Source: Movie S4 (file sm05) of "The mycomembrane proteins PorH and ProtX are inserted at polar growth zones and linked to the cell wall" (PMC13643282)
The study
The authors ask where and how proteins are placed in the mycomembrane, the outer membrane of this bacterium, using tagged surface proteins (PorH, ProtX) and fluorescent labels.

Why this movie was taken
To follow envelope components over hours of growth. Live cells lacking native porH and carrying IPTG-inducible ALFA-tagged PorH were prelabelled, then imaged on an agarose pad without label. Three panels show the same field, each a fluorescence channel over phase contrast: left, MM (mycomembrane, red, 6-TMR-trehalose); middle, PG (peptidoglycan cell wall, cyan, HADA); right, PorH (green, Atto488 anti-ALFA nanobody, which binds surface-exposed tag). One frame every 20 min, 0 to 240 min on the printed clock. Scale bar 3 µm according to the Movie S4 caption.

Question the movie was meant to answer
As cells grow and divide without fresh label, what happens to the intensity and position of each of the three labels?

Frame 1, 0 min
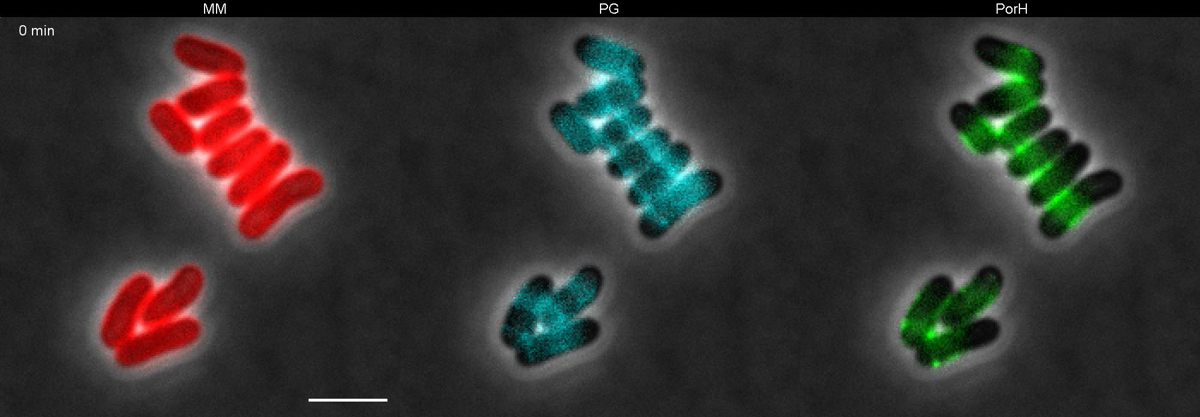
*Corynebacterium glutamicum* is a rod that, as known from other work, elongates by inserting new wall at its poles, builds a septum at midcell, and then separates its daughters by abrupt V-snapping. Its peptidoglycan is joined through arabinogalactan to mycolic acids, which anchor the mycomembrane; free trehalose mycolates complete this outer membrane, and small porin proteins such as PorH sit in it. Here each layer carries its own earlier mark: 6-TMR-trehalose in the mycomembrane glycolipids, HADA in the crosslinked wall, and nanobody on PorH already exposed at the surface. With no fresh label, growth should dilute all three. A mobile component should spread over new surface, whereas a fixed one should stay on old surface and leave new zones dark.

About ten rods lie in two small clusters, some at angles consistent with recent snapping. Mycomembrane label encloses whole cells, poles included. HADA fills the cell bodies but leaves many tips dark, so these cells probably grew at their poles between labelling and imaging. PorH is patchier, often a central band or one half of a cell, with at least one bare pole. The three layers therefore already differ at the start: PorH and old wall are restricted, while the glycolipid is not.

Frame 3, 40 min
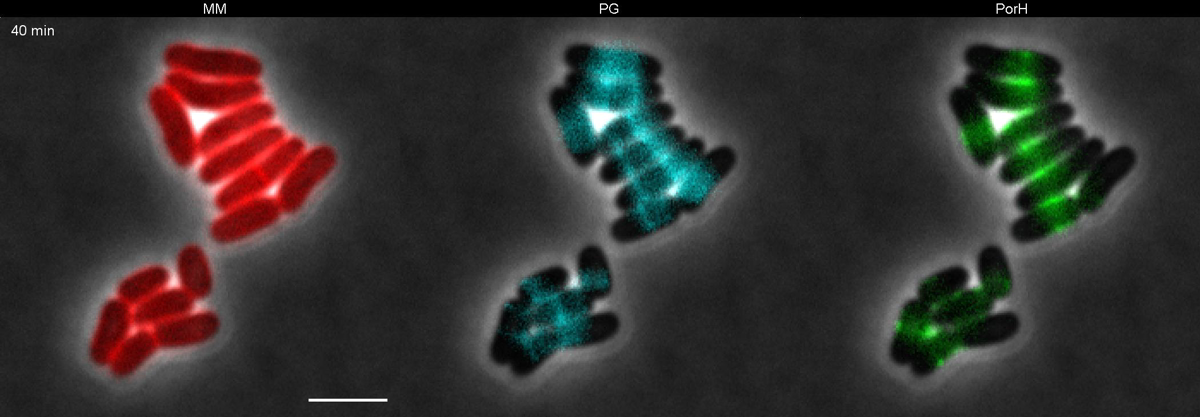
The cells keep elongating and dividing, and the three labels begin to behave differently. The constricted rod at the end of the upper cluster snaps into two angled daughters by 20 min. By 40 min its neighbour has a mycomembrane-labelled line across midcell, and all three rods of the lower cluster have become pairs.

The mycomembrane glycolipid dims but still outlines every cell, including its growing tips and that division site, so labelled lipid is probably spreading into new membrane. HADA instead stays on the older sidewall while dark caps lengthen beyond it, as expected if new wall is inserted at the poles.

PorH follows the wall more than the lipid: its patches stay in place and bare poles extend. Bare here means free of old PorH, not of porin: in the same study's surface-assembly movie, newly exposed PorH appears strongly at poles and division sites, and such new protein would be unlabelled here. After the first snap, one daughter keeps most of the PorH and the other is mostly dark, so the old porin is inherited unequally.

The glycolipid signal summed over the colony has barely changed while cell area has grown by about a quarter, so dilution is enough to explain its dimming, and bleaching could not make the polar pattern.

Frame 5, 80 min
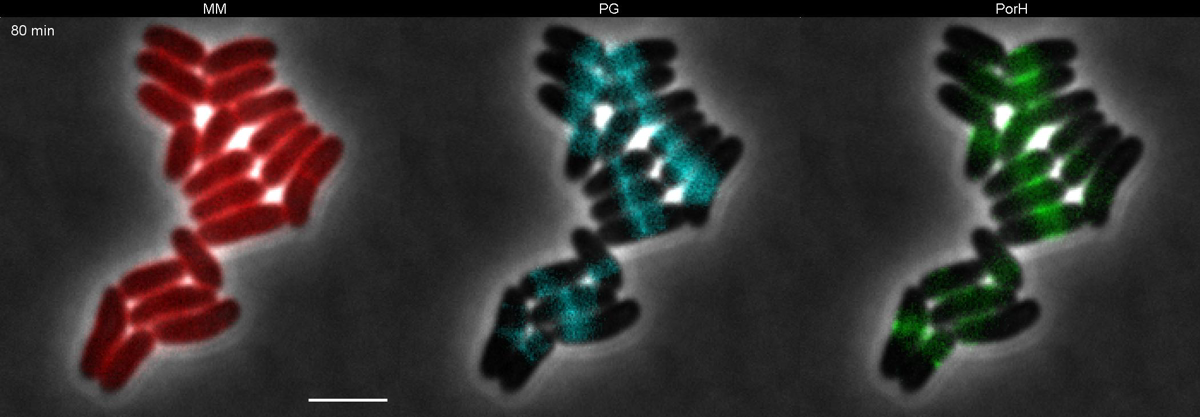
The upper cluster goes through a wave of division while the six newborn cells below only elongate. By 60 min the top rod has snapped into a V and two central rods, one already septated at 40 min, have separated. By 80 min three more divide, including the second rod, whose glycolipid-lined septum showed at 60 min, and the bent outermost rod now has its own septum.

These divisions separate old wall from old porin. HADA goes to both daughters as two zones flanking the division site, with dark old poles. PorH stays mostly with one daughter, even though its sister keeps labelled wall. So PorH appears as immobile as the wall but marks a narrower territory, perhaps surface older than some of the HADA-labelled wall; this refines my earlier "follows the wall".

The glycolipid keeps fading fairly evenly, reaching old and new poles alike. Its total over the colony is still within about 5% of the starting value although cell area has grown at least 1.5-fold, so lateral mixing and dilution account for most of the fading, with little bleaching needed. PorH in the retaining daughters also dims, but shows no clear spread into bare tips.

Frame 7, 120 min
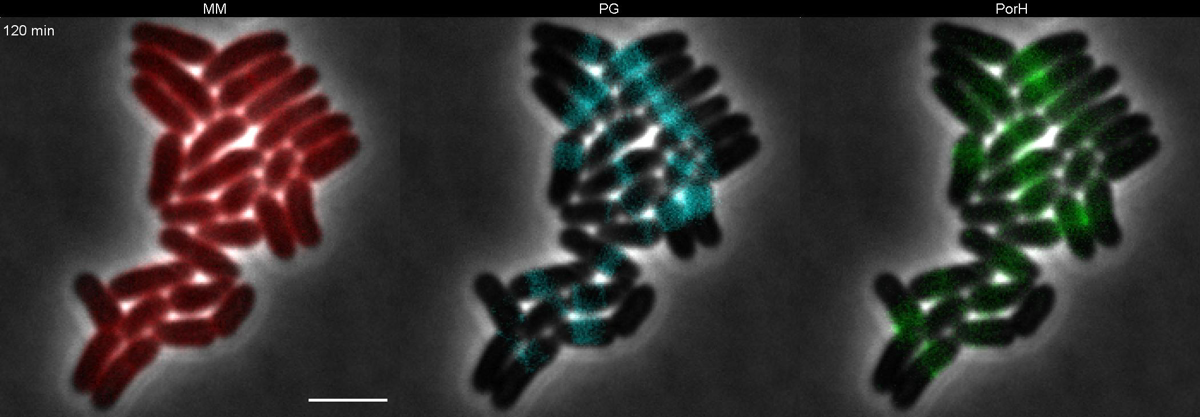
The cells have entered another round of division, and the old wall is now shared less evenly than before. By 100 min the bent outer rod of the upper cluster and the bottom rod beside it have separated; inside the cluster, one daughter of the rod that was septated at 40 min has divided again, leaving a short cell. By 120 min the bottom rod's neighbour has divided, as have three of the six lower cells, one by snapping into a sharp V.

My earlier statement that HADA goes to both daughters no longer holds generally: one new lower daughter is almost entirely dark, probably because its septum formed at the edge of the labelled zone. In some cells HADA has become a crisp band with dark wall on both sides, which suggests that new poles have also started to elongate, though less than old ones.

PorH is again inherited unequally. The bottom rod's patch goes mainly to one daughter, and the V-shaped pair keeps it mostly in one arm. PorH borders look softer than HADA's, so slight local spreading remains possible. The glycolipid continues to dim but covers every cell, including daughters lacking old wall and old porin.

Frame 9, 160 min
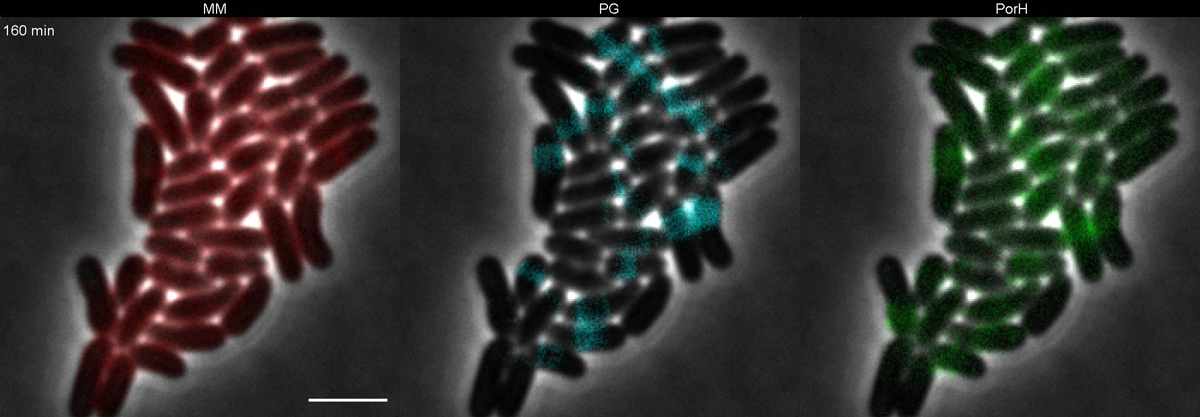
The cells complete another wave of divisions, and dilution is now strong enough to show how firmly each component is held. By 140 min the lower cluster's bottom rod has split: one angled daughter takes the PorH patch and the HADA band, leaving its sister nearly free of both. By 160 min the middle of the three parallel rods on the upper left has snapped beside its labelled wall: the short inner daughter takes nearly all the HADA, and the long outer daughter, probably built by old-pole growth, is left dark.

HADA bands dim but stay sharp, about 1 µm wide, while dark wall extends beyond them, so the crosslinked wall is barely redistributed.

PorH behaves less rigidly. In the upright rod on the flank, the stretch carrying PorH has lengthened from about 1.5 µm at 80 min to about 2.5 µm, well beyond a HADA band that has not widened. This weakens my earlier view that PorH is as immobile as wall: it probably spreads slowly, although rising background may exaggerate the change. Faint signal in formerly bare cells is poor evidence of movement, because the summed PorH-channel signal has risen by nearly half since 120 min with no fresh nanobody.

The glycolipid fades further but stays even, consistent with mixing and dilution, perhaps plus bleaching.

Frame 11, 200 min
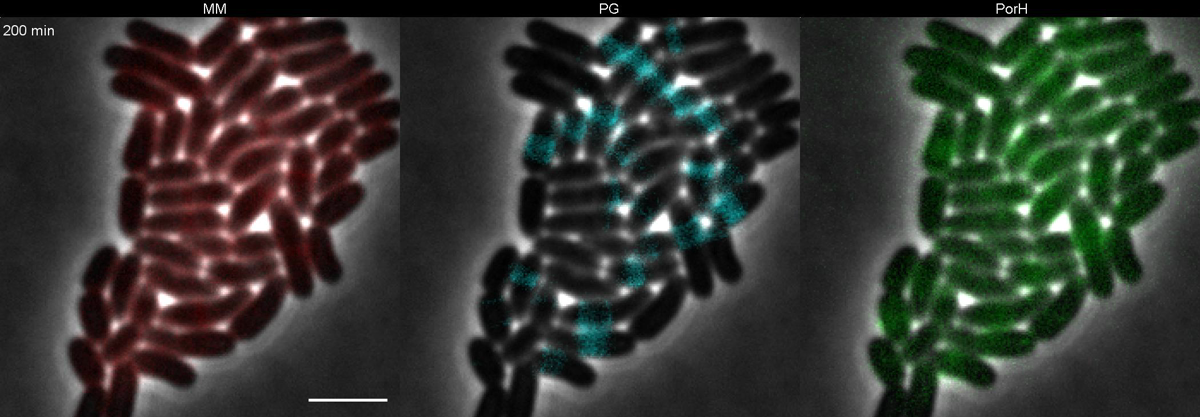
The colony keeps dividing, and dilution has now reached the point where faint PorH signal is hard to interpret. By 180 min the upright flank rod has split off-centre from its HADA band: the upper daughter takes the band and most of the PorH, and the lower is almost free of old wall. The bent outer rod beside the PorH-rich cell also snaps, with HADA mainly in one arm. By 200 min the lower cluster's outer upright rod has divided, leaving its PorH largely in one daughter.

HADA bands remain sharp, so old crosslinked wall stays put while new wall pushes it apart.

PorH patches lose contrast and soften, compatible with slow spreading. But formerly bare cells now glow throughout their interiors and the empty pad becomes speckled, and the signal summed over the colony nearly doubles between 160 and 200 min. With no fresh nanobody, this rise is probably autofluorescence plus display scaling, so the growing uniformity among cells cannot be read as old PorH moving into them.

The glycolipid dims further, without old-pole or new-pole gaps.

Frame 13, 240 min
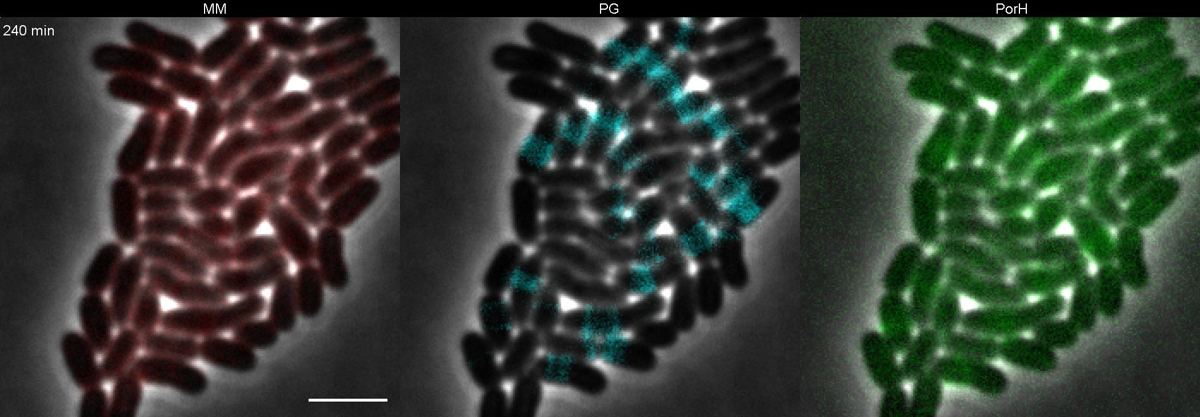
The colony divides again, and the wall a daughter inherits depends on where the septum cuts relative to old material. By 220 min the unlabelled outer rod on the lower edge has snapped into a V, yielding two daughters without HADA. The PorH-rich rod has also divided: its inner daughter takes the HADA band and most of the PorH, while its outer sister is nearly free of both. By 240 min a lower rod has split through its HADA band, giving each daughter a labelled new pole.

HADA bands remain confined, so the old crosslinked wall is partitioned by division rather than mixed.

PorH is still strongest in the retaining daughter, which supports slow redistribution at most. Elsewhere its contrast is nearly lost, and the empty pad now glows too, so display scaling prevents this late uniformity from being read as spreading.

The faint glycolipid still outlines cells lacking old wall, supporting mobility with dilution, though bleaching may contribute.

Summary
C. glutamicum* elongates by adding wall at its poles, builds a septum, and separates its daughters, often by V-snapping. About ten rods grow into a crowded colony over 240 min, with divisions throughout. At 0 min mycomembrane label covers whole cells, HADA leaves many tips dark, and PorH is patchier still. By 40 to 80 min dark-walled poles lengthen beyond the HADA while the glycolipid, though dimmer, still covers them. PorH goes mainly to one daughter and leaves poles free of old protein. From 100 to 120 min some HADA zones have become bands with dark wall on both sides, and some daughters receive almost no old wall; at 160 min one short daughter takes nearly all of it. Through 240 min these bands stay sharp and are passed on or split according to where the septum falls. The glycolipid fades evenly. PorH patches soften and lose contrast while background rises, so by 200 min most cells look faintly alike. Polar growth thus conserves old wall locally, whereas labelled glycolipid appears to mix across the surface.

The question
The movie answers it for two labels and partly for PorH. Mycomembrane glycolipid dims steadily but covers old and new surface alike (0, 80, 120 and 240 min). Its colony total falls only about 3% by 80 min and 12% by 120 min, while cell area roughly doubles by 120 min, so dilution of a mobile lipid explains most of the dimming; later loss may include bleaching and cells leaving the field. HADA remains in confined bands about 1 µm wide while unlabelled wall extends beyond them (80 to 240 min), so crosslinked wall is not mixed. The bands do dim, and total HADA halves by 160 min; bleaching, wall turnover or the display cut-off could cause this. PorH patches stay mostly in place and bare poles extend through about 120 min; the labelled stretch then lengthens in the flank rod (about 1.5 to 2.5 µm between 80 and 160 min), so spreading is slow at most. In the study's photobleaching movie a bleached patch of glycolipid partly refilled within a minute, while HADA and PorH did not, which agrees. After about 160 min PorH-channel signal rises without fresh nanobody, eventually in the empty pad too, and prevents firmer conclusions. Surface-layer protein PS2 of this species also shows old protein held on the sidewall and new protein added at poles [PMC12337289].

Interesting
1. Sister cells inherit very different amounts of old PorH, even when both keep old wall (80 min). Surface age, and perhaps permeability, may differ between sisters, although unlabelled new PorH may fill the bare poles. The asymmetry is clear; a functional effect is a guess. Lineage tracking with total PorH stained at the end, plus a dye-uptake assay, could test it.

2. The dark old pole often extends further than the new pole beyond the HADA (80 to 120 min), and by 160 min a snap can yield a long daughter of new wall beside a short one holding the old. New poles may begin elongating later or more slowly. I am moderately sure, because initial labelling was uneven. Pulses of a second wall label, with DivIVA imaged and pole age tracked, would measure this.

3. Labelled glycolipid lines septa before visible separation (40 to 60 min). Existing lipid may enter the division site before snapping, although two adjoining surfaces could also give a brighter line. I am moderately sure of the line and unsure of its cause. Photobleaching the septum and following recovery, together with a plasma-membrane marker and electron microscopy, could separate these explanations.

